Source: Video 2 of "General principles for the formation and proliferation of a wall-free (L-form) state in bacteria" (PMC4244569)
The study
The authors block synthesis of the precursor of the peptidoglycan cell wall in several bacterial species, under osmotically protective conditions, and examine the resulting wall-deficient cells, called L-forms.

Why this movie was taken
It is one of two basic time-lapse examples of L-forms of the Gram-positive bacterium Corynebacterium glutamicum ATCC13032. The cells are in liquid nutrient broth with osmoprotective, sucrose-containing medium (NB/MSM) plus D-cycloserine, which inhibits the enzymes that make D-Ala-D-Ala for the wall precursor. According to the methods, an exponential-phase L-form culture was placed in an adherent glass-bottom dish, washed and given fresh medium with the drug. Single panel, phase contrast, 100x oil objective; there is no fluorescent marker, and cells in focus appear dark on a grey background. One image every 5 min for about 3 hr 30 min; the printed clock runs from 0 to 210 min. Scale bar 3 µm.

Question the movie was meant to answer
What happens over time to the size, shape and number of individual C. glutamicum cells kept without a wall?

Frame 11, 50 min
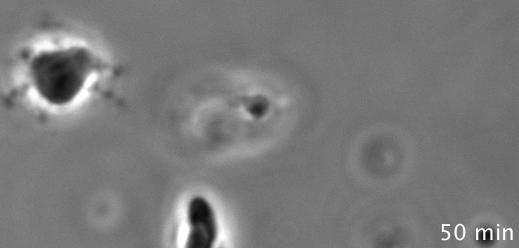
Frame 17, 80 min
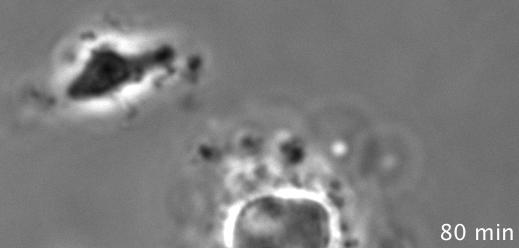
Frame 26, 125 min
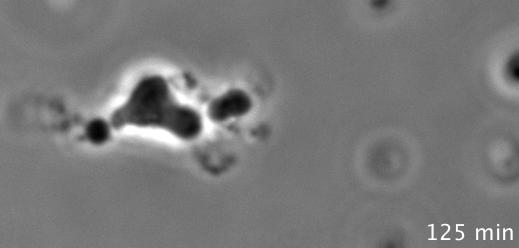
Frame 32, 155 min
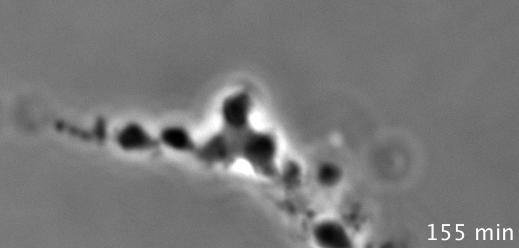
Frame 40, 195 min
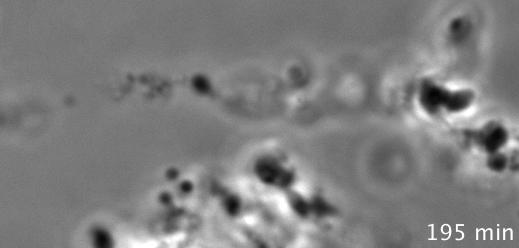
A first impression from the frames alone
A granule string persists at one end, and the larger bodies form between it and the parent. Seen: strands lie at the parent's left side by 35 min and recur there through 60, 80, 105-110 and 120-140 min. The left bud at 115-125 min appears at the junction between string and parent, and later bodies lie on the parent side of the string. Size therefore changes sharply from submicron granules at the tip to bodies of about 1-2 µm. Granules also lie beyond the right bud at 90 min. Inference: the string may be the oldest, thinnest part of an arm, pearled first into vesicles, with later and thicker arm material making cell-sized bodies behind it. It could instead be shed mycolate-rich envelope from a former pole, or the adhesive tether. Each option gives that end a persistent identity that a uniform membrane bag would lack.

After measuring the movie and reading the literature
Wall-less bacterium trails a lasting granule string
One wall-less Corynebacterium cell kept a line of submicron granules beyond its left end for over an hour while a lengthening row of cell-sized bodies formed between the line and the mother cell, but similar granules lay on its other sides too, and how the line forms could not be tested.

The cause of the string could not be tested: there is no membrane, mycolate or DNA label, and frames are 5 minutes apart. The full pattern rests on one cell, and was seen in none of four other movies.

In that cell, granules lie on the left in 8 of 9, 8 of 8 and 7 of 7 frames of three successive windows up to 150 min, and form a beaded line from about 105-115 min. Eight measured granules are 0.33-0.60 µm wide, against about 1.1-1.6 µm across for the first row bodies. The only body whose origin is visible is the swollen tip of the left arm at 100-105 min, with granules already beyond it, separate at 115 min. The row then grows from 3 to about 14 µm. So the order string, row, parent is real in this cell.

Three results count against a stronger claim. Granules are not one-ended: the right carries more. What differs is shape, since the left set is narrower in 6 of 6 comparable frames and more elongated in 5 of 6, using hand-set windows that favour this. The string may itself lengthen: one of three thresholds shows no trend, one a significant and one a borderline increase, partly from false detections. And bodies multiply within the row, not only at the parent.

Granules surround the parent before any arm, in 7 of 7 early frames. This speaks against the string being the first-pearled arm tip, but does not exclude it. I favour an earlier chain of surface vesicles with the arm growing behind it, at about even odds.

The cerulenin movie is a weaker control than it looks. Linear granule groups occur in 7 of 13 sampled frames, against 10 of 13 without the drug, and about half as many granules are counted at 745 min. The clearest string hangs from cells that were lobed at the time. It shows only that strings occur where no cell-sized row formed, in one field.

The source paper does not describe the strings in the passages read. Figures 3A and 5E show granules unmarked; Figure 1G shows no clear string. The nearest paper opened reports pearled strands on Listeria L-forms; C. glutamicum vesicle release is also known. What remains new is a C. glutamicum case and its order in one cell. Membrane, trehalose-mycomembrane and DNA stains at short intervals would decide between the explanations.

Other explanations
1. The string is the oldest, thinnest tip of the same arm, pearled first (first reader's idea; about 20%). For: collinear beyond the arm tip. Against: granules precede the arm and lie on all sides. Not excluded: early granules need not be the later string.
2. Shed mycomembrane or envelope (about 15% as sole source; could also be what the beads are made of). For: C. glutamicum releases membrane vesicles, and penicillin-induced ones hold vesicle chains (PMC7835258). Untested here. A single former pole fits poorly with granules on all sides.
3. Debris caught on a tether (about 10%). For: loose clusters pass in frames 14, 20, 36 and 41. Against: the string keeps its place at the end of the row through these passages.
4. Beads swell into bodies, as strands become cell-like in Listeria (about 5% as main route). For: a small outer body at frame 30 looks large at frame 31. Against: that jump in 5 min fits focus or reordering better, and the one body with a visible origin came from the arm tip.
5. Optical artefact: rejected; granule depth is 19-57 grey levels in 8 of 8 measured.

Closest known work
Nearest, opened: PMC5123018. Listeria L-forms make extracellular vesicles joined to the mother by thin FM4-64-positive, GFP-filled strands carrying small vesicles ('pearling'), stable under shear; strands can become cell-like; similar strands are cited in Streptobacillus and Bacillus. Same: bead strings on L-forms in liquid. Left as new: the case in C. glutamicum, and in one cell the lasting order granules - cell-sized row - parent.
PMC7835258 (opened): walled C. glutamicum releases membrane vesicles; penicillin-induced ones hold vesicle chains. Differs in scale and in having walls.
PMC4244569 (source, passages and figures opened): blebbing and tubulation in general.
PMC10269601 (abstract only): mycomembrane blebbing makes vesicles.
PMC4490561 (abstract only): beads-on-a-string in dying monocytes.

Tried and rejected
- Granules exclusive to the left: rejected.
- Constant string length: not established; two of three thresholds point to growth, one significantly, with known false points.
- First granule counts in Videos 5 and 6: replaced, because large pale spheres were missed and their texture could be counted. The remade count still undersegments the largest spheres.
- Cerulenin as a clean arm-free control: rejected, the string-bearing cells were lobed.
- Cerulenin leaves granule output unchanged: not supported; 109 against 215 at 745 min, one field each, with different crowding.
- Ring near x=28 as anchor: stationary, but no link to the string resolved.
- Lineage of row bodies, and of granules between frames: not traceable at 5 min.
- DNA, cytoplasm or mycolate in granules: not testable.

